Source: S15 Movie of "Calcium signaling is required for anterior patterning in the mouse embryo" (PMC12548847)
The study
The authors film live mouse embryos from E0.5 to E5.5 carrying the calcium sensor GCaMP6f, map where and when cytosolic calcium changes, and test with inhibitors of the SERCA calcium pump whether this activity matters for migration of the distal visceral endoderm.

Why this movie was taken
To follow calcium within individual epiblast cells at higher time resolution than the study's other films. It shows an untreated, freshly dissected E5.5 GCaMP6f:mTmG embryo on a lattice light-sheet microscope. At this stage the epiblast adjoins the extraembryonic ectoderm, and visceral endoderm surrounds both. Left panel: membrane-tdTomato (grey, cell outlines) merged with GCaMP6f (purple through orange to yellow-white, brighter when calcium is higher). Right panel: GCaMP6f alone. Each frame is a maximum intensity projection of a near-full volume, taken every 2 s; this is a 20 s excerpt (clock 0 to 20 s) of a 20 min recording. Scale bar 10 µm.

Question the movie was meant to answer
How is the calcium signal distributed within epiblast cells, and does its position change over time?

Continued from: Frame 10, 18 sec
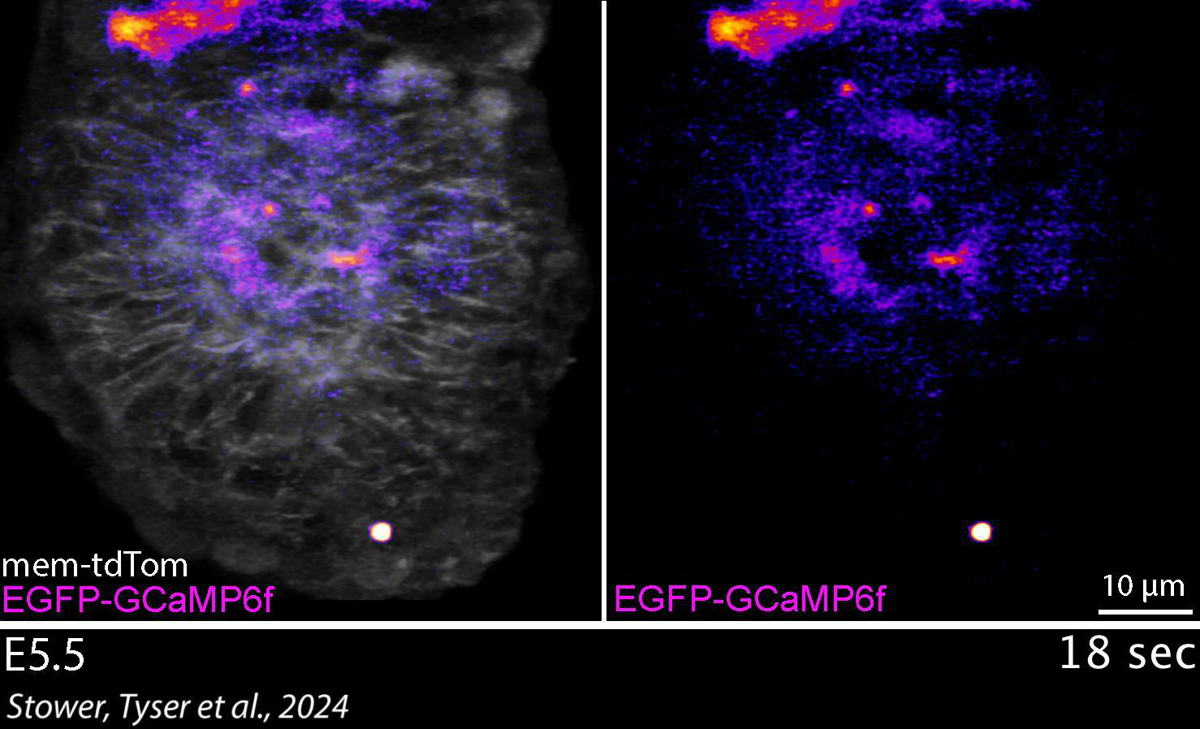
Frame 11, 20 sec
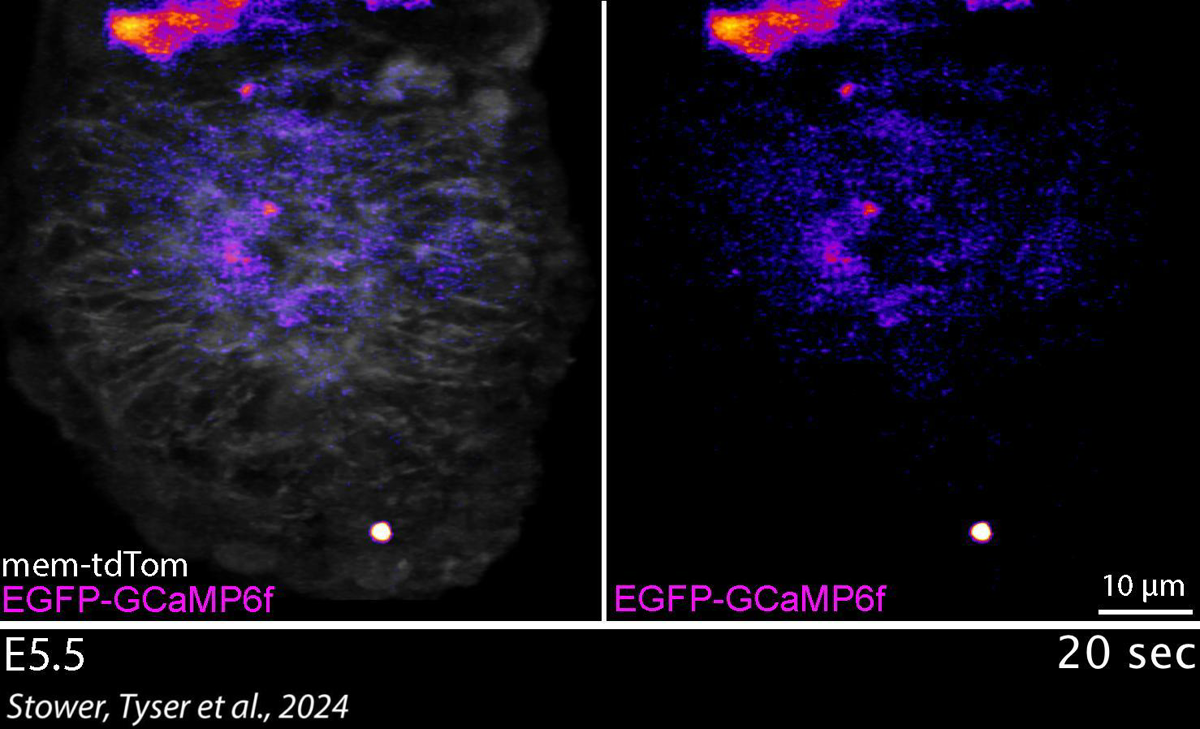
The last strong epiblast calcium rise has now ended, returning most of the tissue to a low, speckled baseline. The apical streak across the centre, still bright at 18 s, falls almost to background in 2 s, so it was a late-clearing remnant rather than a site of lasting release. The tdTomato image dims by about 30% throughout, but steady GCaMP6f signals do not, so the streak's loss is real calcium removal, probably by SERCA and plasma-membrane pumps.

Two foci and a weak patch bordering the central gap stay in place. The focus beside the patch has kept nearly the same brightness through the whole pulse, so it is more likely a static fluorescent structure than a release site. One proximal group remains high, still on its own time course.

Across these 20 s, many epiblast cells amplified local calcium into cell-wide rises, then cleared it with individual delays. Signal changed extent and strength without clearly travelling between cells, and the visceral endoderm in view stayed dark. The distal spot never followed this cycle. It is only 2 µm across and drifts about 0.6 µm while the tissue beneath stays still, so it is probably loose debris rather than a cell.

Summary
The E5.5 epiblast raises cytosolic calcium in cell-wide pulses, probably through IP3-receptor release from the ER, then clears it with SERCA and plasma-membrane pumps. At 0 s, most epiblast cells were near baseline, with small GCaMP6f patches around the centre, where apical ends converge. From 4 to 8 s, calcium rose at several sites, mostly central, although one early site was basal. By 10–12 s, it filled much of several elongated cells, outlining darker, probably nuclear, regions, while neighbouring sectors stayed quiet. Decline began in many cells by 14 s. At 16 s, the basal parts were mostly dim, while remnants persisted nearer the centre. These faded by 18–20 s, returning the epiblast to a pattern much like that at 0 s. Most proximal tissue also cleared, but one group, probably extraembryonic ectoderm, kept brightening. Active cells thus shared a pulse of roughly 15 s in all, about 7 s at half height, rising more slowly than it fell. Release and pumping mechanisms are inferred, because nothing here perturbed them.

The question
The movie answers this partly. Calcium is unevenly distributed within epiblast cells, and its extent changes within seconds. It is usually strongest towards the apical end, seems to reach the basal end later (10–12 s), then shrinks back towards the apical side (14–16 s) before disappearing (18–20 s). Much of the apparent spread need not be movement. Beside and across the centre, basal signal during the rise is matched by a weaker copy of the apical signal with no delay, as a fixed apical-high gradient would give; the distal cell's base lags by about 1 s. The decline fits that gradient less well: at the distal, proximal lateral and across-centre sites, the base dims earlier than the apical level predicts, by up to about 2 s. So the position of the signal changes mainly by losing its basal part first. Projection overlays converging apical ends, and membranes run between some paired sites, so these ends may belong to different cells.

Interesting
1. Separated epiblast cells pulse nearly together while sectors between them stay dark (12 s). A signal in the shared apical lumen, such as ATP, could trigger only receptive cells; selective gap-junction coupling is an alternative. In another embryo of the study a visceral endoderm cell fired before adjacent epiblast, but here the visceral endoderm in view stayed dark. Timing: moderately sure; cause: a guess. Test purinergic and gap-junction blockers, and uncage IP3 in single cells.

2. A small focus and a patch beside the central gap occupy nearly the same places at 0 and 20 s. The patch brightens with the pulse and could be an apical release site. The focus barely changes, and another untreated embryo has two similar dots near its epiblast centre in every frame for 10 min, so static fluorescence is more likely than release. Persistence is fairly sure; identity is not. Image single planes faster with ER and cilium markers and a calcium-insensitive channel.

3. One proximal group brightens steadily through the epiblast pulse and stays high after it (18–20 s), while other proximal sites clear. In a second untreated embryo, extraembryonic ectoderm signal also climbed slowly through an epiblast pulse, which supports separate control. Moderately sure, because the tissue border is unmarked here. Analyse the full 20 min with lineage markers, then compare isolated tissues.

